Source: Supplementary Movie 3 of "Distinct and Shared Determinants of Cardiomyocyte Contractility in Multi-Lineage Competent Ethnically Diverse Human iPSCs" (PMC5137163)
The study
The authors differentiate several human induced pluripotent stem cell lines, and the human embryonic stem cell line H9 (WA09) as a control, into various cell types. For cardiomyocytes they compare the lines in flat (2D) culture and in custom PDMS microwell arrays, and look for gene expression differences between lines.

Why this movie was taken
It is a closer view of part of a microwell array loaded with cells of the control line. H9-derived cardiomyocytes from 2D culture were dissociated into single cells, seeded at high density and left to assemble in the wells; the caption refers to day 5. Phase microscopy, single greyscale view, no fluorescent marker and no drug treatment mentioned. The round outlines are the microwells (diameter 200 µm); the area between them is the inter-well surface. Playback is at 1X speed (real time). There is no printed clock or scale bar; frame interval and total duration are not stated.

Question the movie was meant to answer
How do the cells behave inside the wells and in the areas between them, and is there any movement in either place?

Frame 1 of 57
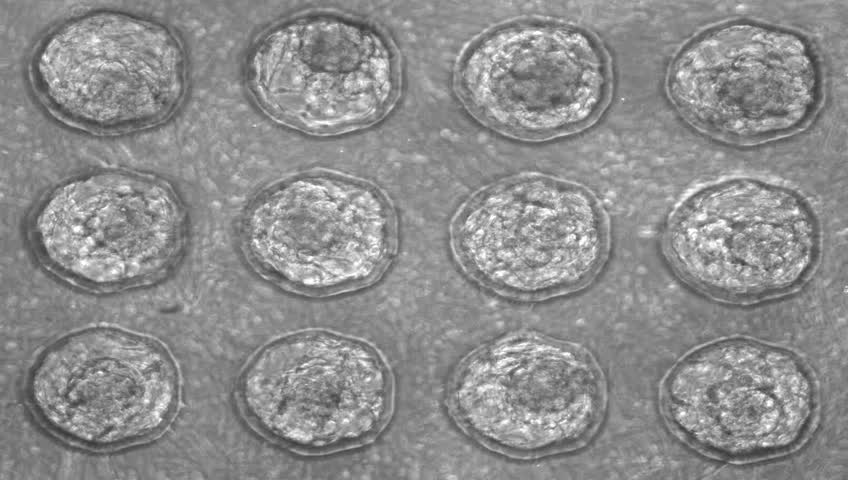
Cardiomyocytes derived from H9 embryonic stem cells have been dissociated and left to reassemble, so this movie asks whether they have rebuilt tissue that contracts. In cardiomyocytes generally, an action potential opens L-type calcium channels, calcium released from the sarcoplasmic reticulum lets myosin pull on actin in the sarcomeres, and calcium reuptake relaxes the cell. Immature stem-cell-derived cardiomyocytes often fire spontaneously, and gap junctions let one cell's beat spread to its neighbours, while cadherin junctions transmit the force. Real-time playback is suited to this, since a beat lasts a fraction of a second.

By now the cells have packed into dense, multilayered aggregates in all twelve wells. Many have a darker, probably thicker core, with elongated cells or fibres curving around it along the wall. Compaction is uneven: in the second well of the top row, a dense cluster sits off-centre, and strands span the looser space around it, probably under tension. Between wells, faint streaks and rounded bodies suggest a thin layer of spread cells with some loosely attached ones, though the focus there is poor. Such a layer could couple the wells electrically or mechanically. One still frame cannot show beating, nor distinguish cardiomyocytes from non-muscle cells.

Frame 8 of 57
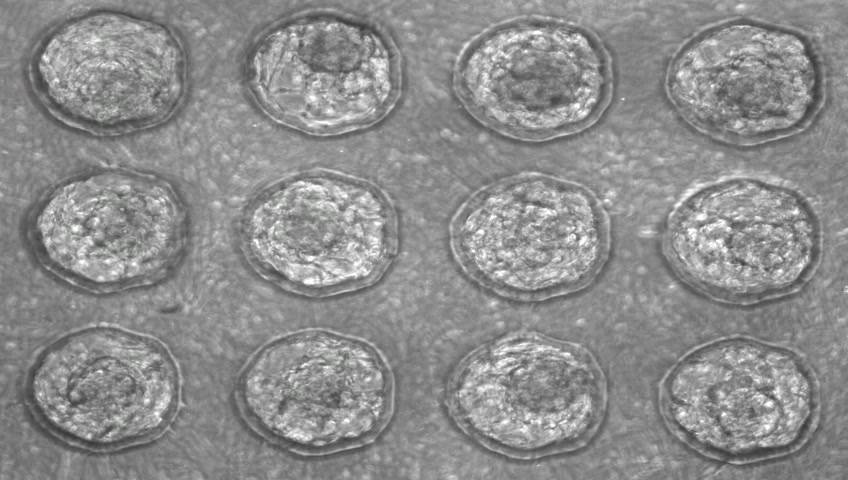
Cardiomyocytes in all twelve wells are already contracting, and some have beaten more than once. Most aggregates in the first two columns are displaced in frames 1 and 2, relax by frames 3 and 4, then shift again at frame 5, this time together with every other well. The well rims stay in place, and parts of the strongest aggregates move by about 2 µm within one frame. That is too fast for migration or compaction and fits myosin shortening sarcomeres after a calcium rise. The first-column wells stay shortened through frame 6 while most of the fourth column has relaxed; all are back near rest by frame 7. At frame 8 only the last well of the bottom row contracts, so that aggregate can fire without visible movement in its neighbours.

The off-centre cluster in the top row moves too, but weakly. A patch of cells between the wells, just outside the first top-row well, is drawn toward the first column at frames 5 and 6, and another just below the third middle-row well shifts at frame 5. These cells either contract or are dragged by the beating aggregates.

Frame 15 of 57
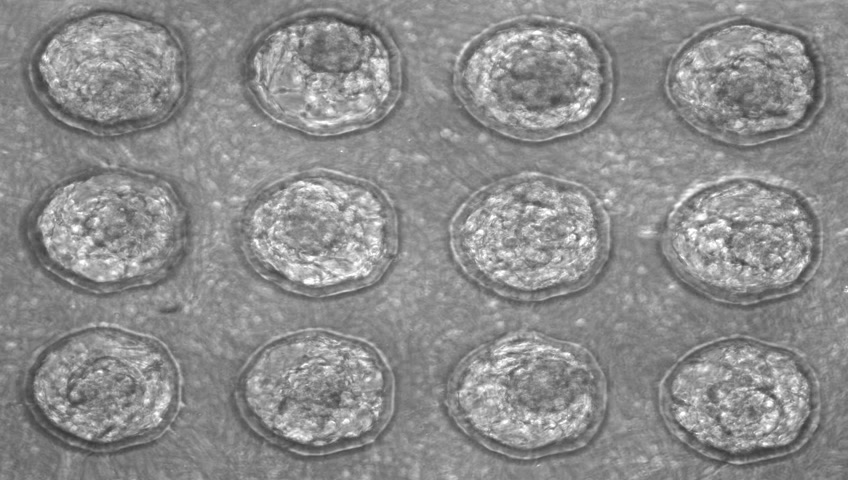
Cardiomyocytes go through two more contractions and end the interval at rest. After frame 8 the last bottom-row well relaxes at once. The first-column and neighbouring second-column aggregates of the top two rows begin to shift at frame 9, all twelve wells are shortened at frame 10, and those early starters are the last to finish, still partly shortened at frame 11. This order suggests that excitation reached the first two columns before the rest, although a single frame of lead is close to the sampling limit.

At frame 14 the beat is regional. Most wells in the first two columns and the third top-row well contract clearly, while the last bottom-row well stays relaxed and the fourth-column wells above it hardly move. Either the signal failed to reach them, or they beat at a moment between frames; each displacement lasts only one or two frames, so short beats can be missed. By frame 15 calcium reuptake has probably let myosin release actin, and the aggregates have recoiled.

The off-centre cluster and its surroundings shift slightly at frames 10 and 14. The cells just outside the first top-row well move with that well both times, whereas most of the surface between wells stays still.

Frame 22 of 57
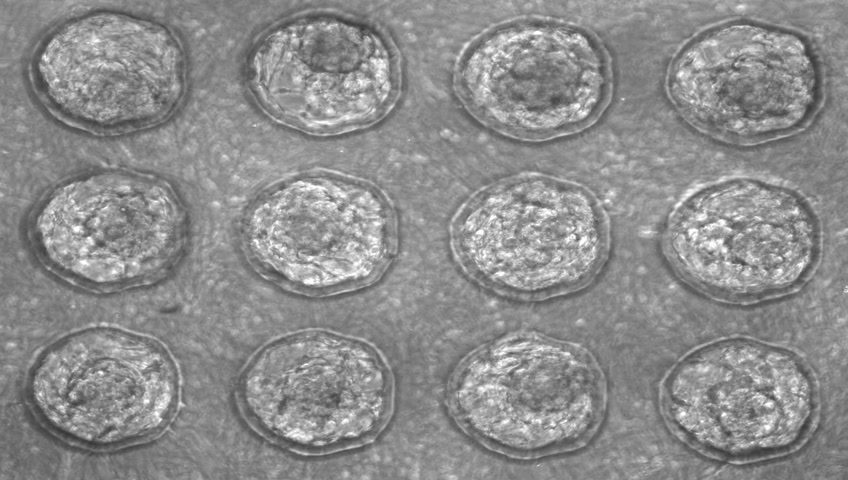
Cardiomyocytes in different parts of the array contract in turn, then all together. At frame 16 the upper two fourth-column wells shift, with weaker movement in the third top-row well and the last bottom-row well. At frame 18 the first two columns take over, while the last wells of the middle and bottom rows rest. At frame 19 the third and fourth top-row wells shift. Around frame 21 the wells of the first two columns are already well into shortening while the fourth column is still relaxed, and at frame 22 all twelve are contracted.

The aggregates therefore do not behave as one unit, nor as twelve independent ones: neighbours share beats, and the first two columns lead the array-wide beat. A conduction delay across the array would give this order, as would two pacemaker regions that only sometimes capture each other. Repeated beating without any mentioned stimulus fits spontaneous pacemaking, probably by funny current and calcium cycling.

The cells just outside the first top-row well are pulled along at frames 18, 21 and 22, so the layer between wells is mechanically involved there. The off-centre cluster moves weakly with its neighbours.

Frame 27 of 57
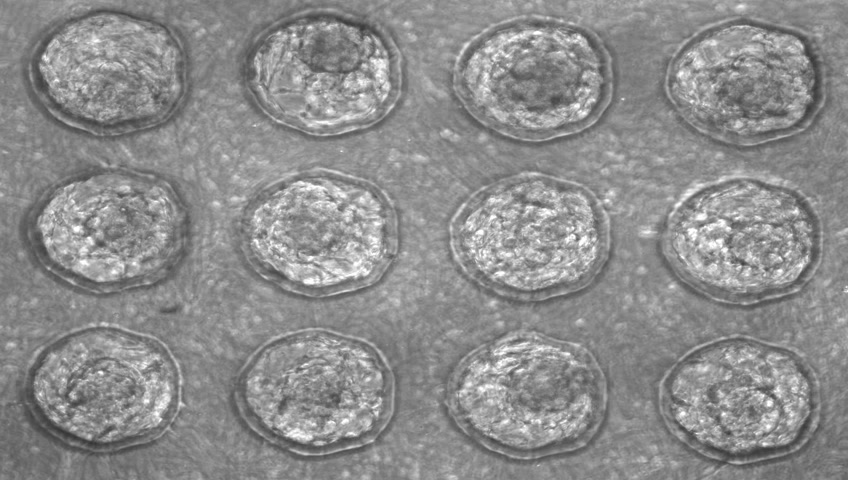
Cardiomyocytes relax from the array-wide beat at different times, and the groups then fire separately. At frame 23 the first top-row well and the first two middle-row wells are still shortened, while most other wells have already returned to their resting shape; the first group had also begun earlier, so its shortening lasts longer or consists of two fused beats. At frame 24 the last wells of the middle and bottom rows contract with the last top-row well, more weakly, while the first two columns rest, and the last bottom-row well is still shortened at frame 25. By frame 26 the first group is shortening again, and at frame 27 most of the first three columns are contracted while the last wells of the middle and bottom rows are relaxed.

The interval therefore ends in systole for much of the array, with myosin pulling after a fresh calcium rise. Separate firing of the two sides argues against one signal reaching every well each time. Cells just outside the first top-row well shift strongly at frame 23 and again at frame 27, so tissue between wells follows its neighbouring aggregates.

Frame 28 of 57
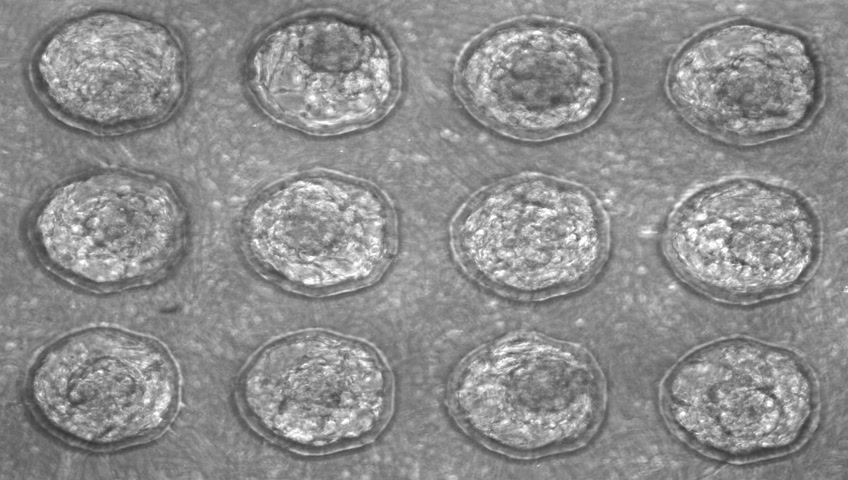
Cardiomyocytes in the first three columns relax within this single frame, so that all twelve wells are now at rest. The aggregates that were shortened at frame 27 return to their resting shape, most visibly in the first column and the second middle-row well, and the weakly moving off-centre cluster in the top row goes back too. The last wells of the middle and bottom rows were already relaxed and show no matching recoil.

So fast a return fits calcium being pumped back into the sarcoplasmic reticulum, myosin letting go of actin, and stretched matrix and cell junctions springing back; phase contrast shows only the shape change, not the calcium. The cells just outside the first top-row well slide back at the same time, as expected if they are attached to that aggregate or beat with it. Relaxation in one frame also shows that a whole twitch can be almost as short as the sampling, so beats may be missed between frames.

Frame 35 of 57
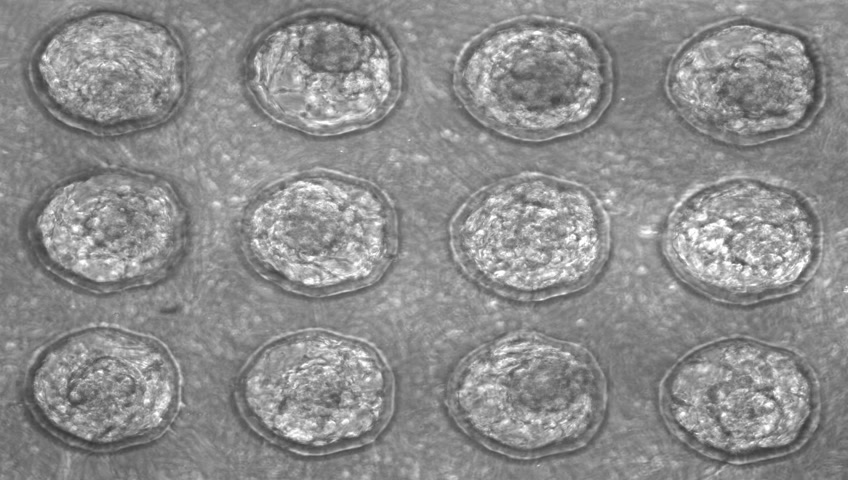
Cardiomyocytes on the fourth-column side of the array now fire in a rapid series while the first two columns fall nearly silent. The last bottom-row well contracts alone at frame 29. At frame 30 the first wells of the top two rows start to shift, and at frame 31 all twelve wells are shortened. After that, the fourth-column wells and the third bottom-row well contract at frames 33 and 35 and relax at frames 32 and 34, with smaller movements in the third top-row well. The first column stays at rest at frame 33 and shifts only faintly at frame 35.

A region with its own faster pacemaker could do this, with block or decay of the signal before it reaches the first column. Another possibility is that the first column beats slightly earlier and its short twitches fall between frames. The strict one-on, one-off pattern is at the sampling limit, so the true rate may differ from one beat every two frames.

The cells outside the first top-row well move at frame 31 but not at 33, matching their nearest aggregates. A patch below the third middle-row well shifts at both.

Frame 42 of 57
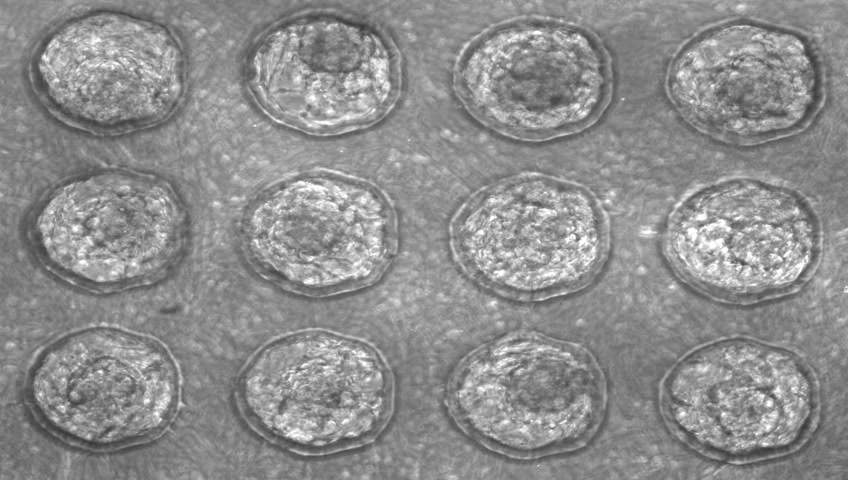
Cardiomyocytes in the fourth column and the third bottom-row well keep contracting on every second frame, at 37, 39 and 41, and relax in between. The third top-row well joins clearly at 37 and 41. At frame 41 the beat spreads further: the off-centre cluster's well in the top row and the first two bottom-row wells contract, and the first wells of the upper rows shift faintly. By frame 42 every well is at rest.

The graded spread suggests that the signal fades from the fourth column toward the first, as it would if excitation weakened or failed across poorly coupled tissue; brief beats caught at different phases by slow sampling could look similar. The return to the same resting shape after each beat fits elastic recoil once calcium reuptake ends the cross-bridge cycle.

The cells just outside the first top-row well stay nearly still while that well is quiet. That supports reading their earlier shifts as real tissue movement, since stage shake would have affected them whichever wells were beating. The small patch below the last bottom-row well, by contrast, moves with that aggregate.

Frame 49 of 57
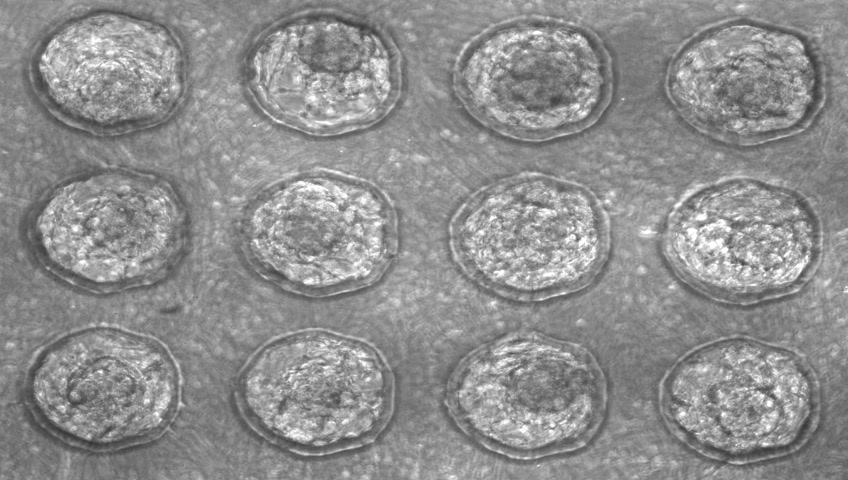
Cardiomyocytes contract on the fourth-column side at frame 43, then across the whole array at frames 45 and 46, and are at rest from frame 47 onward. The shared beat is staggered. The first bottom-row well is fully shortened at 45 and mostly relaxed at 46, while the last bottom-row well is only partly shortened at 45 and reaches its peak at 46. The third middle-row well moves least. A delay of about a frame along the bottom row fits excitation spreading through coupled tissue from the first column toward the fourth, although separate pacemakers that happen to fire close together would look alike over one beat.

The first two columns, nearly silent since frame 31, now beat strongly, so their cells had not lost the ability to contract. The off-centre cluster and the looser tissue around it shift with this beat, and the cells just outside the first top-row well are pulled toward the first column again.

The pause from 47 to 49 affects all wells. It fits diastole, with calcium stores reloading and pacemaker currents probably depolarising the cells toward threshold; very brief beats between frames are not excluded.

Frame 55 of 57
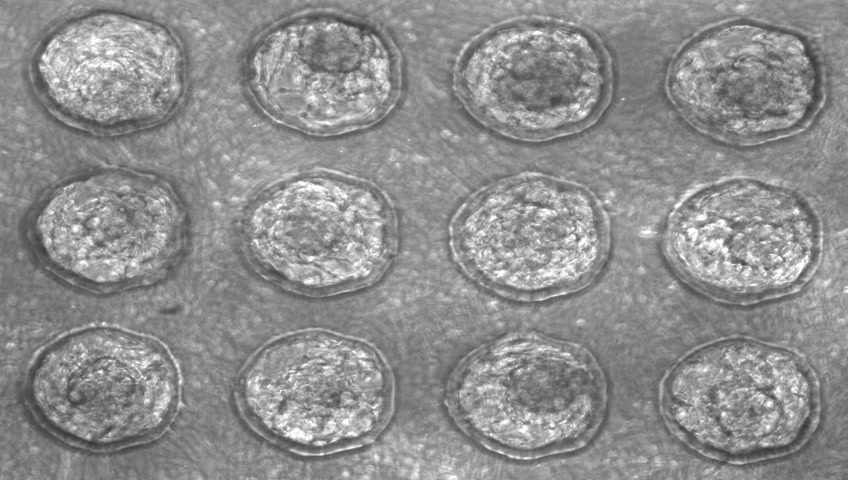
Cardiomyocytes in the first two columns contract strongly at frames 51 and 53, while the fourth column stays almost still until it fires at frame 55. Between the two beats, at frame 52, the first top-row well and the first two middle-row wells relax only partly and the first bottom-row well stays fully shortened. This looks like two beats so close together that relaxation is incomplete, with calcium probably still raised when the second begins. The third-column wells join weakly or late, at 53. All wells are near rest at 54; then the fourth-column wells contract at 55 while the first two columns rest.

The sides have thus swapped roles: the first two columns are now the active part and the fourth column the quiet one. Loss of contractile cells cannot explain either silence. Intermittent conduction between two pacemaker regions can, and so can a fixed delay seen through sparse sampling.

The cells outside the first top-row well move at 51 and 53 by up to about 2 µm toward the first column, and do not move with the beat at 55. The sharper texture in the second bottom-row well at 55 follows a band crossing wells and surface alike, so it is an imaging effect.

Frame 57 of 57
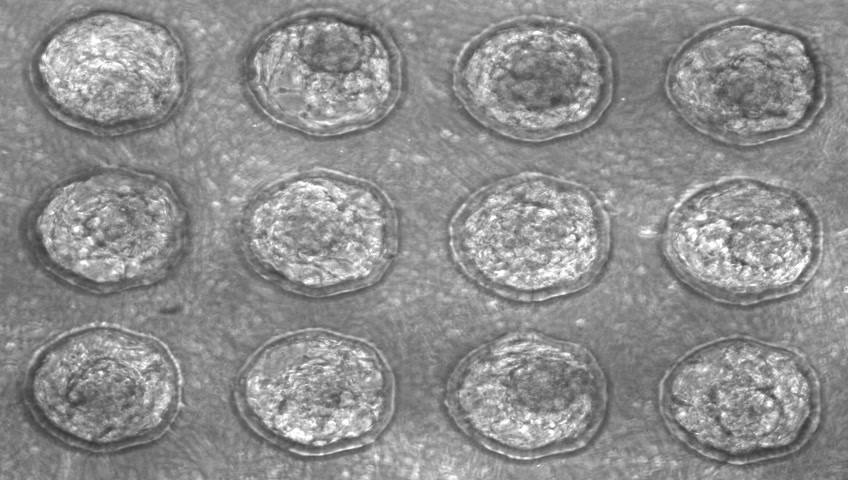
Cardiomyocytes on the two sides of the array again change in opposite directions: the fourth-column wells relax from their contraction at frame 55, while most wells of the first two columns start a new one. A slight shift appears in the first top-row well at frame 56. By frame 57 the first bottom-row well is strongly shortened, and the first two middle-row wells and the first top-row well are about half way to the displacement of their larger beats. The movie therefore stops in the middle of a contraction for these aggregates, with their relaxation unseen. The cells just outside the first top-row well move with it once more.

Overall, H9-derived cardiomyocytes have rebuilt spontaneously contracting tissue in all twelve wells, the third middle-row well moving least. Neighbouring wells share most beats, the two sides of the array share some, and each side has spells when it beats alone. Partial coupling between at least two pacemaker regions is the likeliest reading, but each displacement lasts only one or two frames, so missed beats and small delays could produce part of the pattern. Most of the surface between wells stays still; a few patches beside beating wells move with them.

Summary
H9-derived cardiomyocytes, dissociated and reseeded, have reassembled by day 5 into dense aggregates, many with a dark, probably thicker core ringed by elongated cells. All twelve aggregates beat spontaneously. Most shift at least a dozen times in 57 frames, by about 2 µm in the strongest, for only one or two frames each, and return to the same resting shape. In cardiomyocytes generally, calcium entry triggers sarcoplasmic reticulum release, myosin shortens the sarcomeres, and calcium reuptake permits relaxation; quick, repeated, reversible shifts fit this and not migration or compaction. Beats are shared by nearly the whole array at frames 5, 10, 22, 31 and 45 to 46. Otherwise the first two columns fire without the fourth (14, 18, 51, 53) or the fourth-column side without the first column (16, 24, and 33 to 43 on alternate frames, apart from faint first-column shifts at 35 and 41). The movie ends with the first two columns contracting again. Because a twitch is about as short as the sampling, beats may be missed, so the intervals are not a reliable rate; with no stated frame interval, beats per minute cannot be given. Phase contrast shows neither voltage nor calcium.

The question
Inside the wells, yes: every aggregate contracts and relaxes repeatedly. The first column, the second middle-row well and the last bottom-row well move most; the third middle-row well and the off-centre cluster's well in the top row move least.

Between the wells, most of the thin layer stays still, for example between the third and fourth top-row wells, where the same measurement finds no beat. It is not wholly still, however. Cells just outside the first top-row well are pulled toward the first column by up to about 2 µm in step with that well, and small patches below the third middle-row well and below the last bottom-row well move with beats nearby. Contraction therefore strongly favours the wells. The moving patches may contain cardiomyocytes or may be dragged passively; poor focus could hide smaller movements elsewhere.

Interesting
First, the aggregates form two loosely linked groups. The first top-row well and the first two middle-row wells move almost identically, the fourth-column wells largely share another sequence, and the first group leads several shared beats by about a frame. Partial coupling between two pacemaker regions would explain this. In other work, joined hES-derived or mouse cardiomyocyte clusters synchronise (PMC8178324), and fibroblasts linking cardiomyocyte networks slow propagation (PMC3123623). I am confident of the grouping, less so of its cause, since a fixed delay seen through sparse sampling could make a shared beat look one-sided. Fast calcium imaging, then cutting the layer or blocking gap junctions, would test it.

Second, the dense off-centre cluster in the second top-row well moves in time with its neighbours, but the aggregate's movement is only about half that of the first well. It may contain fewer muscle cells or be held by its strands. Troponin T and fibroblast-marker staining would separate these.

Third, tissue between wells moves beside some aggregates, so there may be a mechanical bridge between them. It is visible, but whether it conducts is a guess. Staining for sarcomeres and connexin 43 in those patches, with voltage imaging, would show whether they are muscle or passive links.

